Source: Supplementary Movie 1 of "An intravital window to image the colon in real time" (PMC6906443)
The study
The authors implant a titanium-framed glass window in the abdomen of mice, with a loosely sutured ferromagnetic scaffold beneath the colon, to image the colon repeatedly in living, anaesthetised animals. External magnets placed on the window during imaging can draw the scaffold up so that the colon is held against the glass; without them it hangs slack.

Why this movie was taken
It is part of the basic test of the scaffold. The mouse is C57BL6/J (no transgenic reporter). Red is intravenous Texas Red-Dextran, which labels the blood in the vessels of the colon. Two panels, both from the same mouse and the same recording session: left, scaffold deactivated; right, scaffold activated by the external magnets. Each panel is a circular field of view and has its own clock in seconds, running from 0 to 48 s; frames are about 0.3 s apart. Scale bar (right panel) 100 µm.

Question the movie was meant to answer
How does the colon tissue, followed by its vessels, behave over time in each scaffold condition, and do the two conditions differ?

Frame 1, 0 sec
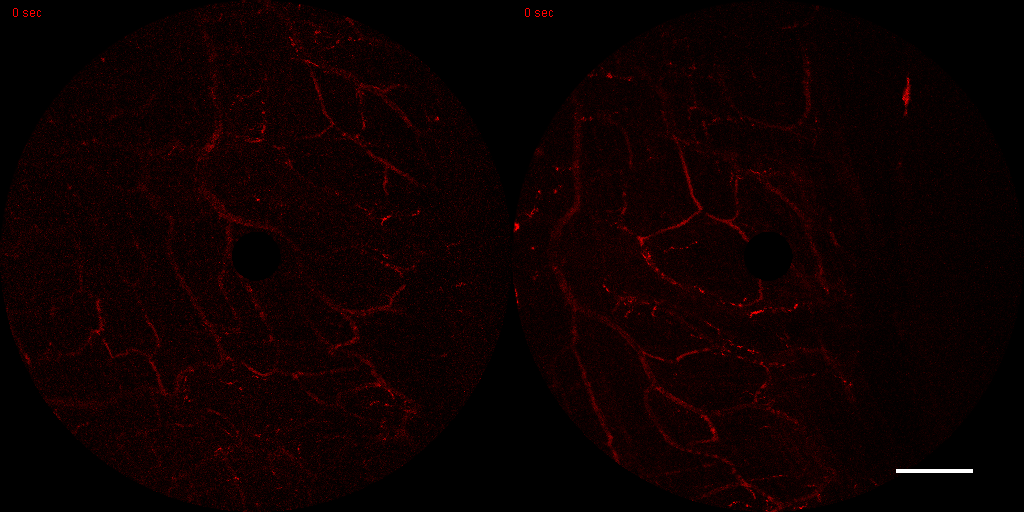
The colon wall is a muscular tube fed by a dense microcirculation. Texas Red-dextran labels the plasma and so outlines the perfused vessels, while muscle, nerves and epithelium stay dark. In a living mouse this wall is rarely still: breathing pushes the abdominal organs rhythmically, the heartbeat adds small pulses, and pacemaker cells (interstitial cells of Cajal) and enteric neurons drive the smooth muscle to contract over seconds to tens of seconds. Because the vessels are embedded in the wall, they serve as landmarks for its displacement and deformation. The experiment asks whether holding the colon against the glass with the scaffold reduces that movement compared with leaving it slack.

At the start, both regions are perfused. Branching, capillary-sized vessels join slightly wider ones, probably venules or arterioles, and enclose dark islands of tissue, so most of the dextran is still in the vessels. Fine beaded segments may be capillaries crossing the focal plane, or dye taken up by cells. With the scaffold activated, vessels fade out along one side, where the wall probably curves out of focus. The two vascular patterns differ, so the conditions must be compared by motion rather than vessel by vessel; one frame cannot yet show any.

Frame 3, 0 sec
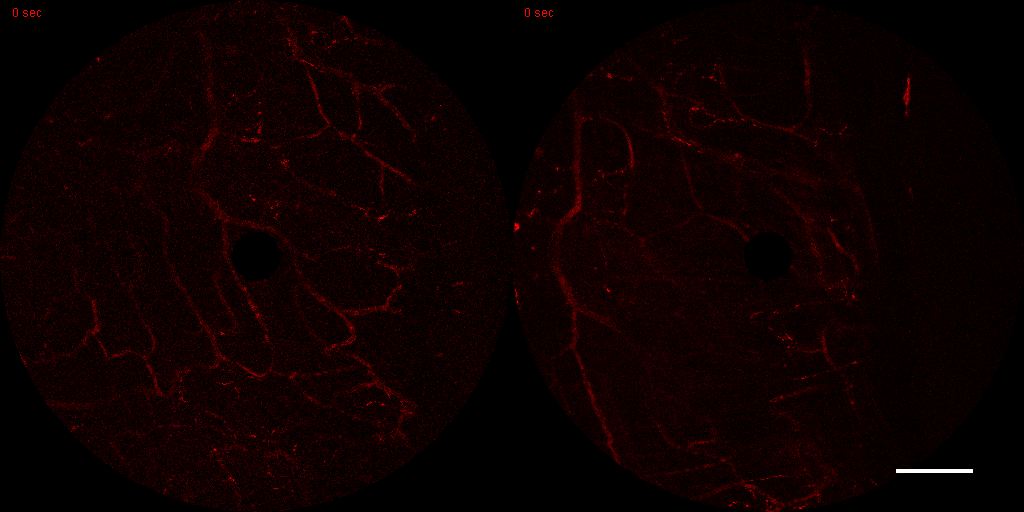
The colon wall moves in both conditions within about half a second, mostly in depth. With the scaffold deactivated, one vessel group dims and others come into view, then the starting pattern largely returns by the next sample, about 0.3 s later, with only slight sideways offsets. With it activated, the wall first holds still, then the central network fades while another set of vessels appears, yet the vessels along the rim of the field, including the large edge vessel, keep their places.

This selective exchange argues against lost perfusion or dye leakage: plasma-filled vessels at different depths are passing through the thin optical section. The central junction, still faintly visible in place, supports this. Breathing is the likeliest driver, since mice under isoflurane commonly take 75-97 breaths per minute (PMC4858227); a smooth-muscle contraction would usually develop more slowly. Magnetic holding has not abolished motion here. The spared rim could mean that parts of the wall are better anchored, but a brief push caught partway through the scan would leave the same pattern. Whether this excursion also reverses remains to be seen.

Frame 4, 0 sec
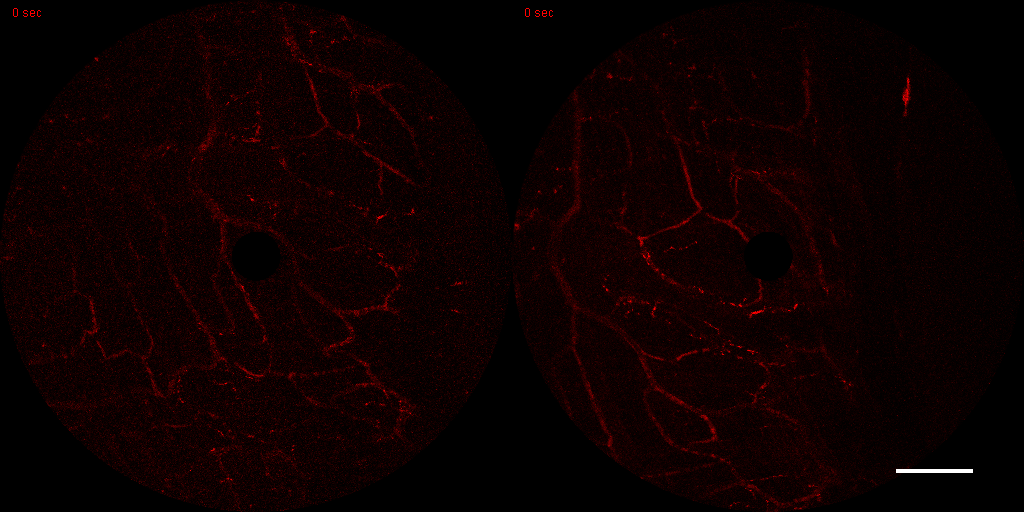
The excursion in the magnet-held colon reverses: within about 0.3 s the wall returns toward its earlier depth, bringing the central network back into the optical section. Its branch point reappears almost exactly where its faint trace lay, and a side branch of the edge vessel can again be followed into the neighbouring loops. Meanwhile the vessels that had come into view near the top dim again. The wall therefore moved mainly in depth and sprang back elastically, with little sliding along the glass, and the edge vessel again kept its place.

So quick a return, with the branching intact, supports a passive push, probably a breath, over a muscle contraction, and shows that perfusion was never lost. One cycle cannot establish a rhythm.

The slack colon barely changes here, showing only slight shifts and small changes in vessel sharpness. It is probably between breaths, so this does not yet mean that slack tissue is steadier.

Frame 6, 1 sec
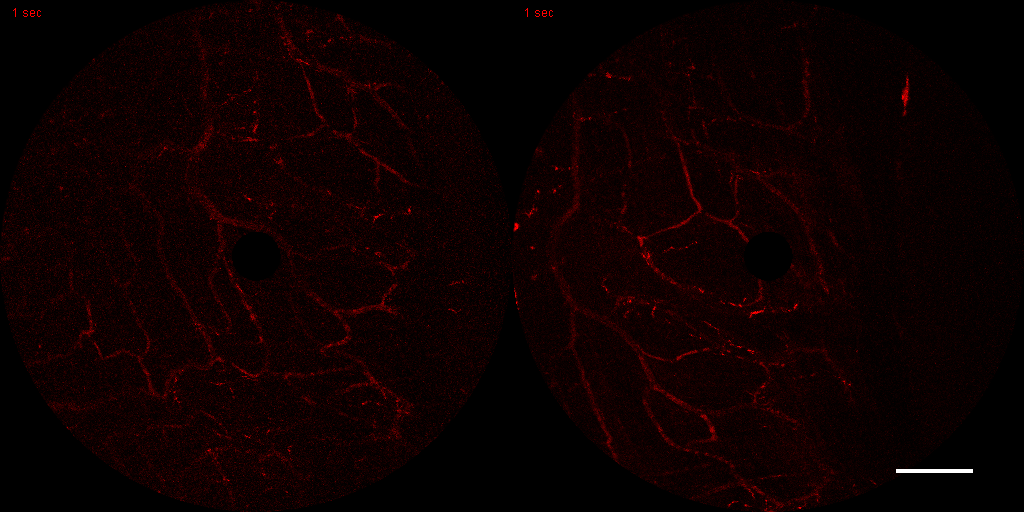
The slack colon slides slowly sideways, while the magnet-held colon stays almost fixed. With the scaffold deactivated, the vessels shift in the same direction over two successive samples, by roughly 3 to 5 µm in about 0.6 s. The shift is slightly larger on the side toward which the tissue moves, so the wall may also be deforming slightly. Branching stays intact, but one limb of the upper arcade fades while a thin vessel in the middle sharpens, suggesting a small tilt or depth change too. Perfusion persists. No depth excursion occurs in these samples, so the slide proceeds between the pushes rather than as part of one. Slow muscle activity, movement of gut contents or settling of the unsupported loop could cause it.

In the held colon, the central branch point and the edge vessel keep their positions, with only slight changes of brightness in small vessels, so the tissue is probably resting between breaths. This is the first sign that holding limits sideways drift more than the brief depth excursions, but under a second of evidence cannot settle it.

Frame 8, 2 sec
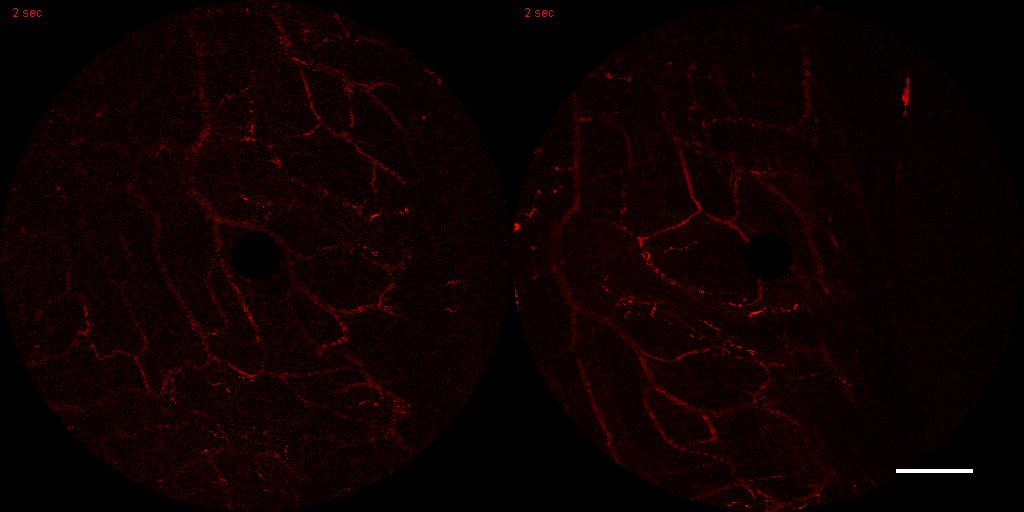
The slack colon makes a second brief depth excursion, while the magnet-held colon stays still. With the scaffold deactivated, vessels on one side of the field, including much of the upper arcade and the branched vessel beside the centre, almost vanish, while capillary loops on the opposite side sharpen or come into view. By the next sample, about 0.3 s later, the original network is back. The central trunk and much of the rim stay visible throughout. The wall may tilt, or its vessels may lie at different depths, but the push may also be too brief to affect the whole of one scan. The branching returns intact, with only about 4-5 µm of sideways offset from the continuing slow slide, again favouring a passive push over a muscle contraction or a perfusion change.

The two slack excursions are about 1.7 s apart. Breathing could produce that spacing, though it is slower than the 75-97 breaths per minute measured in other mice under isoflurane (PMC4858227), and two events cannot prove a rhythm.

The held colon keeps its branch points and edge vessel in place, but its next excursion may simply not have come yet.

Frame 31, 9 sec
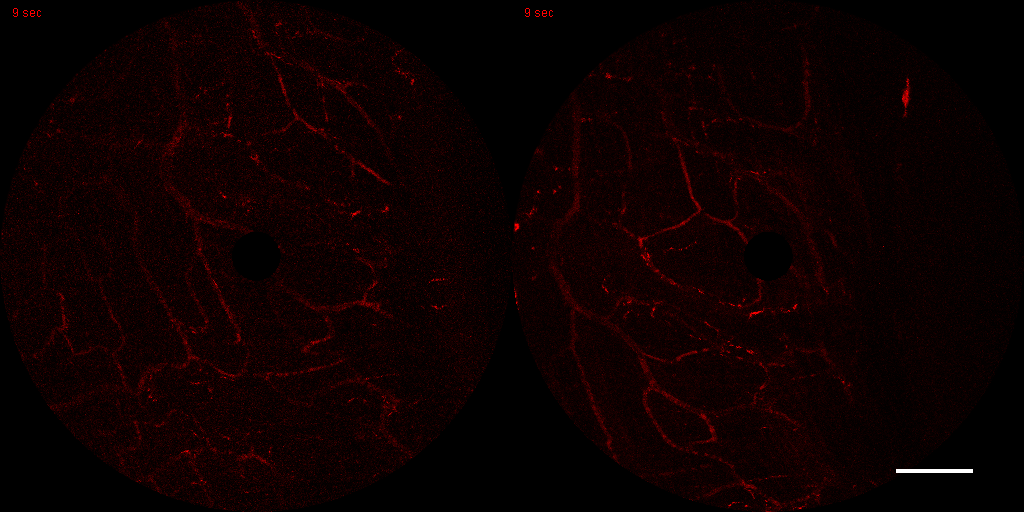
The slack colon has shifted well away from its starting position, while the magnet-held colon has kept its own. With the scaffold deactivated, the network near the centre is displaced by about 27 µm, continuing the earlier sideways direction. The slide ran at about 5 µm/s until about 7 s, then slowed without stopping. Tissue on the leading side moved about 30 µm, but the trailing lower edge only about 14 µm and it had nearly halted by about 7 s, so the wall is stretching, flattening or tilting as it goes. The displacement accumulates through several excursions and is not undone by any of them, so it is a separate, slower motion. Slow smooth-muscle activity, moving contents or settling of the unsupported loop are likely, but the vessels cannot distinguish them.

Brief depth excursions continue in both conditions. In the slack colon they come about every 1.8 s, and in the held colon about every 2.3 s, a regularity that strengthens the breathing explanation. The held colon springs back to the same branch points, so magnetic holding limits drift without abolishing these pulses. Vessels remain filled and connected in both.

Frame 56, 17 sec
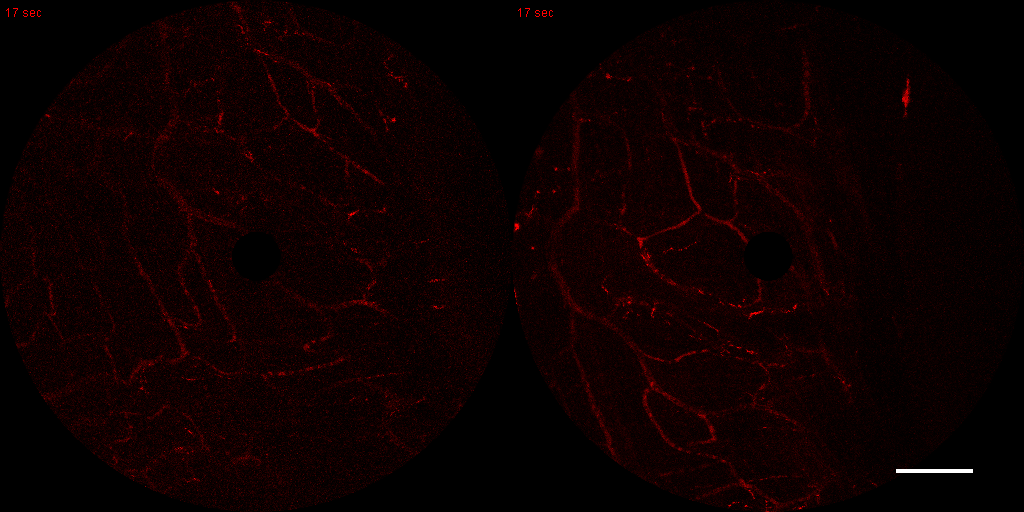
The slack colon's slide is turning, while the magnet-held colon stays at its resting position. With the scaffold deactivated, tissue on the leading side has moved about 12-22 µm further and increasingly at right angles to the first direction, and the centre about 10 µm, while the trailing lower edge has stopped and begun to edge back by about 3 µm. The two sides are therefore separating: the wall is stretching, or a curved wall is flattening or tilting toward the glass. The movement is slower than the earlier shift. A fork of the central trunk sharpens, while capillaries along the lower edge dim, suggesting a small lasting depth change too. Relaxing muscle tone, moving contents or settling of the loop could each explain this.

Brief excursions persist in both conditions. The latest slack one erased almost the whole central network, yet it returned by the next sample; it came about 2 s after the preceding excursion, consistent with breathing. The held colon also shows a pulse, about 2.3 s after its last one, but recovers the same branch points, so holding mainly stabilises its resting position. Perfusion continues in both.

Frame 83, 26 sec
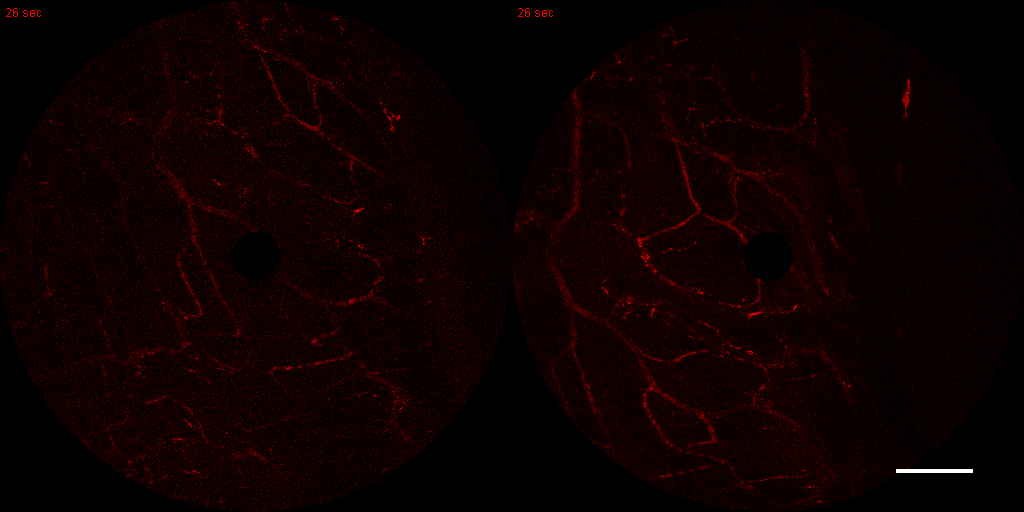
The slack colon has turned: its first sideways slide has ended and the wall now moves mainly at right angles to it, while the magnet-held colon shows no measurable net drift. With the scaffold deactivated, the central fork has moved about 13 µm in the new direction over 9 s and the formerly leading side about 20-27 µm, while the arcade has moved only 4-7 µm. The trailing lower edge has moved back about 9 µm against the first slide, so the tissue between centre and trailing side continues to lengthen, by about 10% since the start. The long limb beside the central fork has dimmed and the adjoining narrow loop is clearer, so depth or tilt is changing too. A loop simply settling would be expected to slow down; a turn with continued spreading suits shifting contents or changing muscle tone at least as well.

Fast pulses persist in both. The held colon rested for about 2 s, then lost its central network for one sample and recovered the same branch points by the next, where the outermost vessels still show the tail of the pulse. Its pulses come about 2.3 s apart, the slack colon's about 2 s, consistent with slow breathing under anaesthesia. Perfusion continues in both.

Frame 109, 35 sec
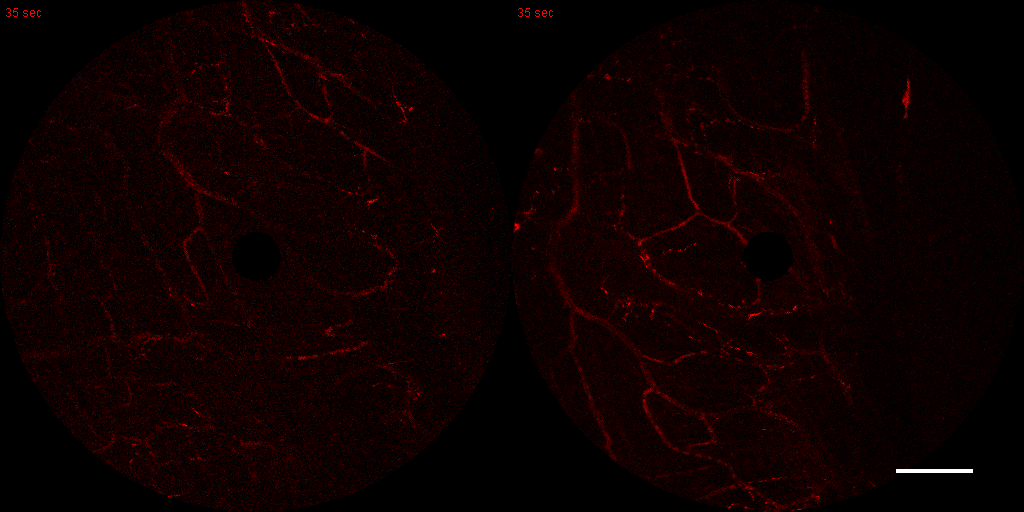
The slack colon has begun to reverse its first sideways slide while still moving across it, and the magnet-held colon has kept its resting position. With the scaffold deactivated, the upper arcade, the central fork and the vessels near the lower edge have all moved about 16-21 µm, partly back along the original sideways direction and partly at right angles to it. The formerly leading side moved about 20-27 µm almost wholly at right angles. The parts thus follow different paths, and vessels on opposite sides are still separating, so the wall is deforming rather than sliding as one sheet. The central wall moves at about 2 µm/s, slightly faster than over the preceding 9 s. Changing muscle tone, shifting contents or a slow turn of the unsupported loop could drive this; the vessels cannot separate them. Fading of a limb beside the central loop suggests that depth or tilt is changing too.

Both conditions still show brief excursions that reverse by the next sample or two. The held colon recovers its branch points within a few micrometres; only its margin has refocused slightly, with vessels gained and lost there. Perfusion persists in both.

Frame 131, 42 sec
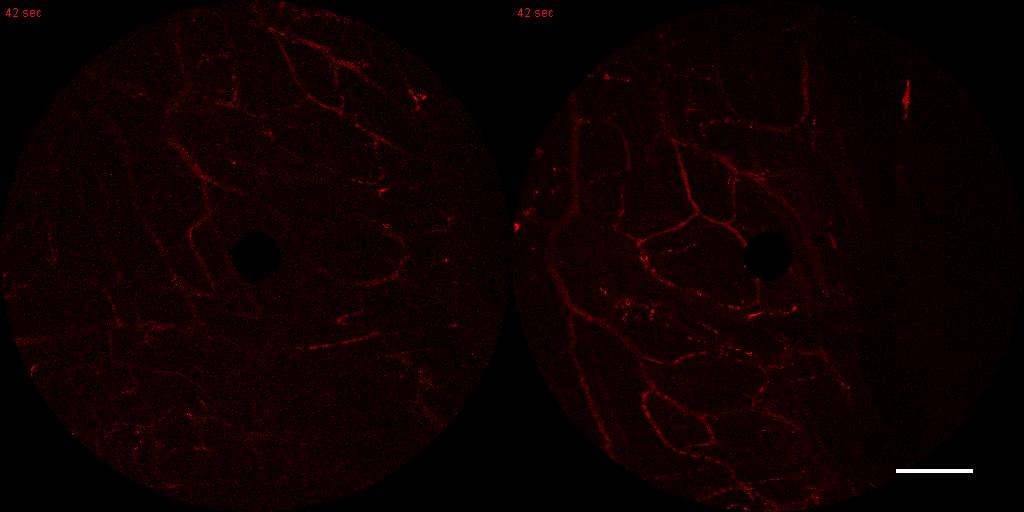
The slack colon keeps moving along its new diagonal path, while the magnet-held colon still returns to its resting position. With the scaffold deactivated, the arcade, central fork and lower vessels have moved about 14-21 µm further at a steady rate, close to that of the previous interval. The sideways part carries them back toward where they began: the central wall has recovered nearly half of its first slide, and some vessels on the trailing side have come back to or past their starting point. The movement at right angles shows no return. The central wall has therefore travelled roughly 95 µm but lies only about 57 µm from its start. Partial return on one axis leaves slow muscle activity possible beside moving contents or passive settling of the loop. The arcade's cross-connection now closes clearly, while lower capillaries have dimmed, so the resting depth or tilt is still changing.

Slack pulses come about every 2 s, as slow breathing would produce. A held pulse spans two samples, affecting the central network at the end of one scan and the outer vessels at the start of the next, as a single brief push would; the branch points recover afterwards. Holding therefore still prevents the drift rather than the pulses, and perfusion persists in both.

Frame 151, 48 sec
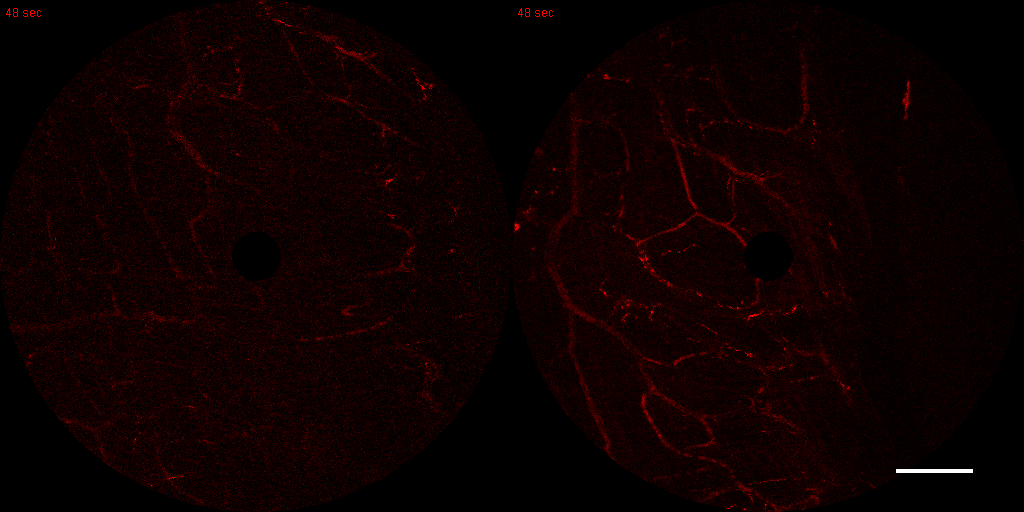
The slack colon ends the recording still moving across its first slide, while the magnet-held colon ends at its own resting position. With the scaffold deactivated, the arcade, central fork and lower vessels have moved about 10-16 µm further, somewhat more slowly and with little sideways return left except along the arcade and trailing side. The central wall's path now totals roughly 105 µm, but it ends about 65 µm from its start because much of the sideways slide was undone. Vessels on opposite sides now lie about 15-25% further apart along one axis, with little change across it, so the wall has stretched, flattened or tilted as well as moved. The arcade's cross-connection has faded, so depth is still changing. Contents filling the loop, relaxing muscle or a turning loop are all possible.

A slack pulse erases the network around the centre for one sample before it returns. The held colon also has a pulse: its outer and lower vessels change while the central branch point remains, as expected if the push struck early in that scan, then everything recovers in place. Holding therefore anchors the wall between probable breaths without eliminating their depth excursions. Both vascular beds stay filled, but dextran filling alone does not measure flow.

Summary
The colon wall is a flexible muscular tube moved by its own smooth muscle, its contents and neighbouring organs. Texas Red-dextran fills its vessels, which act as landmarks.

Two motions were visible. Brief excursions, mainly in depth and lasting about 0.2 s, interrupted both networks throughout: 25 in the slack colon, about 2 s apart, and 21 in the held colon, about 2.3 s apart. This regularity suggests breathing, though 26-31 per minute is slower than the 75-97 per minute reported under isoflurane (PMC4858227). Pacemaker cells of the mouse colon fire about 15 times per minute in other work (PMC7806270), slower than these pulses.

The slack wall also moved slowly: about 20-40 µm sideways by 9 s, turning from about 10-25 s to move at right angles while the sideways part reversed, completely in some vessels. Most vessels travelled about 95-125 µm but ended 50-95 µm from their start, more on the first leading side. Opposite sides separated by about 15-25% along one axis, so the wall also stretched, flattened or tilted.

The magnet-held wall kept its landmarks within about 3 µm, without measurable stretch. Both beds stayed filled, although flow itself was not measured.

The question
Partly answered, clearly for slow drift. The slack arcade, central fork and lower vessels travelled tens of micrometres and changed depth or tilt, while the held branch point and edge vessel stayed nearly fixed. The conditions therefore differ: the activated scaffold stabilises the resting position and shape.

It does not abolish the brief excursions. They were slightly rarer in held tissue and equally short, but the recordings are separate, so breathing may simply have differed. Whether holding makes them smaller is unclear, because depth was not measured. One mouse, two regions and one recording per condition cannot establish how general the effect is or what drives the drift.

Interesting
1. The slack wall turns between about 10 and 25 s and its two sides spread apart. This could reflect relaxing muscle, filling by contents or a curved loop flattening. I am confident of the turn and the spreading, not their cause. Longer recordings with depth stacks and a smooth-muscle calcium reporter, before and after a muscle relaxant, would help.

2. Excursions often remove only part of a network. The affected zone is a ring whose radius shifts from pulse to pulse, and sometimes the centre is hit in one sample and the rim in the next, in both conditions. A scan running from rim to centre that catches a 0.2 s push explains this better than tilting or local anchoring. I am confident of the pattern and moderately confident that breathing drives it. Respiratory recording with faster volumetric imaging, or a short ventilator pause, would test this.

3. In held tissue, a vessel above the central network becomes clearer by about 23 s and stays so, while neighbouring vessels change focus. Slow local flattening or depth creep is likelier than new perfusion, with moderate confidence. Repeated z-stacks would separate these, and red-cell tracking would show whether holding alters flow.

